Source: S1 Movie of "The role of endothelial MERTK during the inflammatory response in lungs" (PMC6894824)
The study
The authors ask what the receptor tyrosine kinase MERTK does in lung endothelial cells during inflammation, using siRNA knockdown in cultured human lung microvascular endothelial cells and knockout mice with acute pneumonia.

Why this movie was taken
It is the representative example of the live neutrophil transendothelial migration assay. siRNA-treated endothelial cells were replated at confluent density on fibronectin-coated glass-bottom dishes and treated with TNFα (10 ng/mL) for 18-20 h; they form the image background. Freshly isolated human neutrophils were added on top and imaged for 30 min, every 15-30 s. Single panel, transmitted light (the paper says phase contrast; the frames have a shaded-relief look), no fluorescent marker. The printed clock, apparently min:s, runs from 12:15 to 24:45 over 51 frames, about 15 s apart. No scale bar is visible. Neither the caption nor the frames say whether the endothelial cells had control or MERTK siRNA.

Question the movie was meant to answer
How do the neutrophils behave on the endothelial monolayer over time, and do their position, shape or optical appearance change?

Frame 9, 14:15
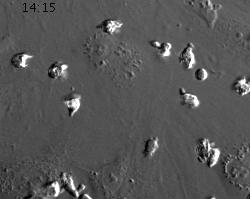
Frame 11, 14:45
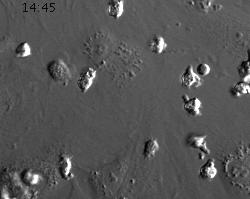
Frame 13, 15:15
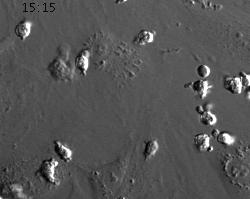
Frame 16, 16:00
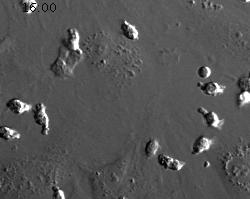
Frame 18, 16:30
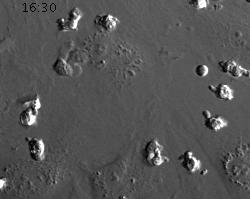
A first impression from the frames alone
Two flattenings and two returns happen within roughly a cell length or two of one another. Frames: the central cell flattens here at 14:15-14:45. A second cell flattens almost at the same place at 18:15-18:45 and becomes compact again close by at 20:00-20:15. The central cell, after travelling away, raises its tip at 22:45 about one neutrophil length from where it first flattened. Another cell broadens briefly a little further up at 20:45-21:00. Inference: these could be uses of one permissive endothelial site, perhaps a loose junction or a small gap. Many crawlers visit this region, so chance is a serious alternative, and the earlier notes treated the events separately.

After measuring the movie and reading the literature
Two neutrophils dive and resurface near one spot
In one patch of one movie of an inflamed human lung endothelial layer, two white blood cells appeared to slip beneath the layer about half a cell width apart and both reappeared on top within about one and a half cell widths, but two entries are too few to tell a shared weak spot from chance.

What could not be tested comes first. This is the paper's only movie, it has no junction marker, and the siRNA condition is unstated. The one available test, clustering against where crawlers actually were, did not exclude chance.

Neutrophils crossing endothelium change from bright, compact crawlers to dim, spread bodies; the source paper uses this as its sign of transmigration (Fig 2B). Here some reverse the change. Of four such entries that I could place, two fall in one patch beside a granular endothelial centre; of three clear returns, two do.

The events are real. The central cell dims over frames 9-11 at about (58,75), a second over frames 25-27 at about (57,66). The second becomes compact again at frames 32-33 near (52,56). The central cell, followed in 32 of 33 frames, wanders up to 61 px away; then a bright knob appears at (75,72) in frame 43. The knob stays nearly in place and grows from 112 to 237 px2 while the dim part shrinks from 845 to 107 px2, as expected of a cell drawn up through a fixed opening. That it passes through the layer is inferred from optics.

Is it one site? The entries are 9 px apart, half a neutrophil diameter, but the returns are 28 px apart. The extra broadening is too far away and partial. In all three clear entry-return pairs, including one on the right of the field, the cell comes back within about a diameter of its own entry, so returns add little independent support. With four entries, some pair falls this close in 6% of random draws, 10% allowing for position error, and the patch was picked after the fact. Pointing the other way, the chance given the first entry is 2%, crawler traffic there is only moderately above average (74th-86th percentile), and the central cell came back after a long excursion. With four entries the test has almost no power. A thin arc through the last return may be a cell border, but both entries are about a cell width from it.

The paper does not report this; it plots total events without positions, and its permeability maps show many scattered leak spots without neutrophils. Clustered transmigration is established (nearest opened: PMC9827561; also PMC10407253), as is reverse transmigration (PMC7190919). A two-way hotspot would combine them; two cells cannot establish it.

Verdict: observation confirmed, shared site undecided, cause untested. A nearest-neighbour test over many fields with live VE-cadherin would settle it.

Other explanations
1. One shared permissive site, a loose junction or gap (about 30%). For: entries 9 px apart, four points within 28 px, the central cell's homing after an excursion. A thin arc seen from about frame 28 passes through return 1. Against: entries about 18 px from that arc, returns 28 px apart, 2 entries only, chance not excluded; the arc may be a retraction fibre.
2. The first passage conditions the layer for the second (about 5%). For: order of events. Against: a single ordered pair.
3. Flattening is apical spreading or a focus change (about 3%). Against: neighbours stay bright and sharp in the same frames; the central cell re-emerges from one end while the rest stays dim.
4. Identity swap or drift (about 2%). Against: continuous track in 32 of 33 frames, small drift. A compact cell overlaps the flat cell's edge in frames 22-25.

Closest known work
Nearest: PMC9827561 (Gronloh 2022, passages opened): TEM events lie closer to one another than random spots; hotspots set by uneven ICAM-1. Same idea, with proper statistics; forward TEM in the passages read.
PMC10407253 (Gronloh 2023, passages opened): second-wave neutrophils near first-wave ones. Two added waves; no returns in the passages read.
PMC8437435 (Arts 2021, passages opened): junctional membrane protrusions as hotspots on TNF-treated HUVEC.
PMC7190919 (JCI 2020, passages opened): reverse TEM, 20-40% of TEM events with LTB4 or ischaemia-reperfusion, in mouse venules.
PMC4504024 (Colom 2015, passages opened): reverse TEM in vivo, citing Buckley 2006 in vitro.
PMC6456621 (Hyun 2019, abstract opening only): two hotspots in vivo.
Left as new: only the combination, entries and returns of two neutrophils in one patch, seen once and not established. Searches were limited to titles and abstracts.

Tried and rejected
Drift as cause. The 20:45-21:00 broadening as a fifth event. Blurred bodies at lower left as flattenings: they look out of focus above the layer. The arc as a proven junction: its kymograph shows a sharp edge from about frame 28 but cannot separate junction from fibre. High occupancy as the full explanation: the excess falls to 19 visits against a mean of 13.1 once dim blobs are removed. Probabilities for 3 or 4 events within 25 px (n=4: 0.016-0.025 and about 0.0005-0.001; n=6-8: 0.07-0.25 and 0.004-0.04) favour clustering but treat entry and return of one cell as independent, so I do not rely on them. Power: with 4 entries a pair must lie within about 8 px to reach 5%, so this test could hardly have succeeded.

